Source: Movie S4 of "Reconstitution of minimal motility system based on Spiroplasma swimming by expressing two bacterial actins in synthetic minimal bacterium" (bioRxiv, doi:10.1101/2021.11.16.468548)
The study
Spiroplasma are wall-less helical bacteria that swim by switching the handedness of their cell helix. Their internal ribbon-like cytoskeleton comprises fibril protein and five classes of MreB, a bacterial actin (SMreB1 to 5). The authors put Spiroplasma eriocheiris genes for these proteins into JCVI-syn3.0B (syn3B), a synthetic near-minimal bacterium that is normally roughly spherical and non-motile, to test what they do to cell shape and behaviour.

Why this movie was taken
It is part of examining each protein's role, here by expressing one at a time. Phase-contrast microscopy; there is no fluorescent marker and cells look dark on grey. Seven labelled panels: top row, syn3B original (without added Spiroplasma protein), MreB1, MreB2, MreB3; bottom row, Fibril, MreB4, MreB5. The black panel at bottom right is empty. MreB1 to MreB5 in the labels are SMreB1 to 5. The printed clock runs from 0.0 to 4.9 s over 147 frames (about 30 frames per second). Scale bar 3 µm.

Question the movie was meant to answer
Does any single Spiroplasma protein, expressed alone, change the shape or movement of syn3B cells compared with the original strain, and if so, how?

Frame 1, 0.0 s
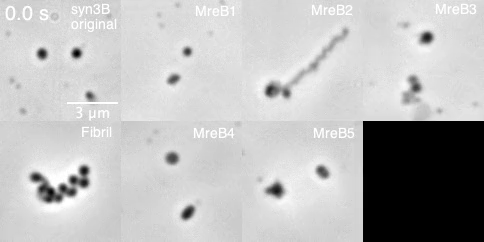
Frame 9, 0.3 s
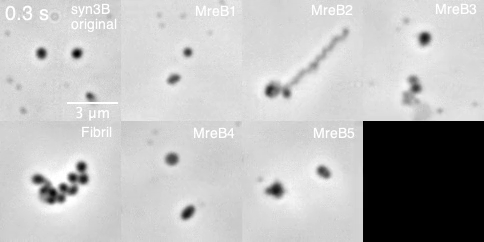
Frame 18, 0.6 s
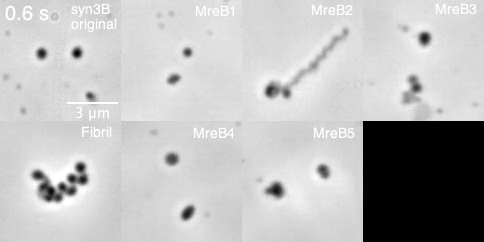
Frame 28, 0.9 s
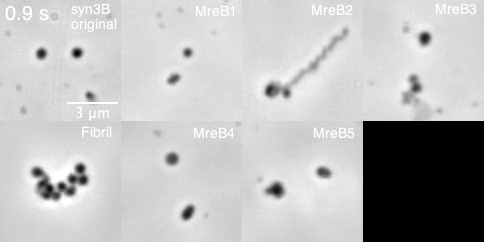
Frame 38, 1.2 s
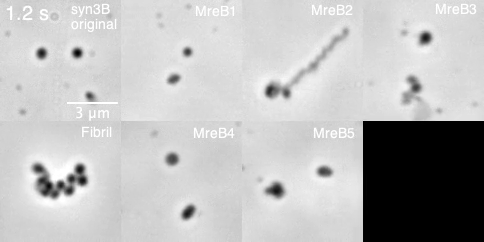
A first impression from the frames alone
Isolated SMreB2 filament: long, straight, regularly bumpy, and static. Frames show a thin process about 5 µm long, paler than whole cells, with small bumps or side-to-side undulations that keep their positions for 4.9 s. Its main axis stays straight and no wave or kink travels along it. Established: a wall-less membrane tube tends to round up, pearl or fluctuate unless something stiffens or pins it, and bacterial actins can form stiff filaments. Inference: SMreB2 polymers could form a stiff core that sets a shallow static helix but cannot switch its handedness, which would separate shape-holding from force production. Alternatives are a string of small undivided bodies, or a process pinned to the glass. Plain syn3B can also make thin tentacles (PMC11925241), and only one filament is shown.

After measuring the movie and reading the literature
One wavy bacterial filament, probably stuck to glass
One minimal wall-less bacterium making the Spiroplasma actin MreB2 has a wavy thread of a kind the authors already reported; it barely trembles for 5 s and its end swings once, which fits being held by the glass, so its stillness does not show a stiff protein core.

First, the limits: the movie holds one SMreB2-only cell, and no test of adhesion, internal polymer or frequency can be run on it. What causes its shape and stillness is therefore untested.

Spiroplasma swims by flipping the handedness of a helical cell. The first reader saw, in syn3B making only SMreB2, a thread that stays straight, bumpy and still, and suggested a stiff core that holds shape without making force.

The thread is real. It is about 4.8 µm long and stays within about 0.11 µm of a straight axis. Its bumps are side-to-side waviness, since width and darkness hardly vary apart from one bead and the tip. No wave travels along it, and the same measure recovers imposed shifts. 'Regularly' is too strong: crest gaps run from 0.66 to 1.23 µm. 'Static' holds for the basal 3 µm. At frames 97-99 the outer 1.5 µm swings once by 4.5 degrees about a hinge near 3.2 µm and stays there, roughly ten times its angular jitter. The base, bodies and dust do not step.

Adhesion is the likelier reason for the stillness. A thread clamped only at its base should tremble far more towards its end, but noise-free variance stays at or below about 70 nm2 everywhere, where a persistence length of 1 mm predicts 9,000 nm2 at 3 µm. Against this, variance relative to the base rises somewhat before the swing, and viscous medium may damp motion. Among two related SMreB2-containing cells measured, the 3-2 helix is still and the 5-2 thread wanders; the latter's base moves too, so neither settles the matter.

The paper already reports SMreB2 filaments and some helices, with varied pitches of 0.66±0.12 µm. Fig. 2C shows what appears to be this cell and Fig. 2B plots its class. A band in the MreB2 lane supports expression, but expression was not matched across strains, and plain minimal cells can make tentacles. Fig. 4 already separates helicity from switching; later work argues this for MreB5 and MreB4 in the same host. The nearest paper, PMC9710875, repeats the SMreB2 result. Only the spacing, jitter and single swing of this cell remain unreported in what I read, and they are minor.

Verdict: a reported shape; a stillness that fits adhesion but does not prove it; one small swing. It should not be cited as evidence for a stiff SMreB2 core.

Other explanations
1. Stiff SMreB2 core gives stillness without glass (about 15%). For: SMreB2 cells can be helical; MreB5 cells without MreB4 are immotile; 3-2 is still. Against: stiffness required; the 5-2 thread wanders, though its basal body also moves (SD 11-23 nm), so that wander is not pure bending, and it contains SMreB5. A core setting the waviness plus glass setting the stillness is compatible with the best explanation.
2. Sporadic tentacle of plain syn3B (about 10%). For: PMC11925241 reports tentacles and chains in some intact cells; only 1 SMreB2 cell is shown and single-protein gel bands differ. Against: authors report filaments for SMreB2 and not for SMreB1, 3, 4, 5.
3. Active helicity switching in the distal part (about 3%). For: one abrupt step. Against: near-rigid rotation, crests moved at most 0.09 µm, no return.
4. String of small bodies (about 2%). Against: near-constant width and darkness.
5. Drift or encoding artefact for the swing: rejected, no step elsewhere.

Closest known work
Nearest: PMC9710875 (passages opened), journal version of the source: same SMreB2 filaments and helices, same pitch. Left as new: only the irregular spacing, jitter profile and one distal swing of one cell, all minor.
PMC13310577 (passages opened): same host; MreB5 forms helical filaments and MreB4 is credited with switching, so the shape-versus-force split exists for MreB5; differs in protein.
PMC9663586 (passages opened): mreB5 alone in Mycoplasma capricolum gives 5-10% helices, short ones with moving deformations; differs in protein, species and movement.
PMC13310574 (passages opened): review; classes 1/4 plus 2/5 needed for force; SMreB1 inhibits SMreB2 filaments in E. coli.
PMC11925241 (passages opened): tentacles and chains in intact minimal cells.

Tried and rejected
Beading. Travelling wave. One regular pitch: spectra gave 0.75, 0.83, 1.1 or 3.0 µm by segment. Drift as cause of the swing.
Went against or weakened my reading: base-relative variance rises before the step; the 5-2 comparison is confounded by base motion and SMreB5; after the step darkness fell about 10% at the tip and 5% at 3.8-4.3 µm, not basally, so slight tilt or defocus, or sampling of a slanted segment, may accompany the swing; single-frame excursions at 94-95 precede it, so it is not perfectly clean. Round-cell jitter in other panels (SD 5-64 nm) is not a matched control; tracking of the free MreB5 cell failed and was dropped.

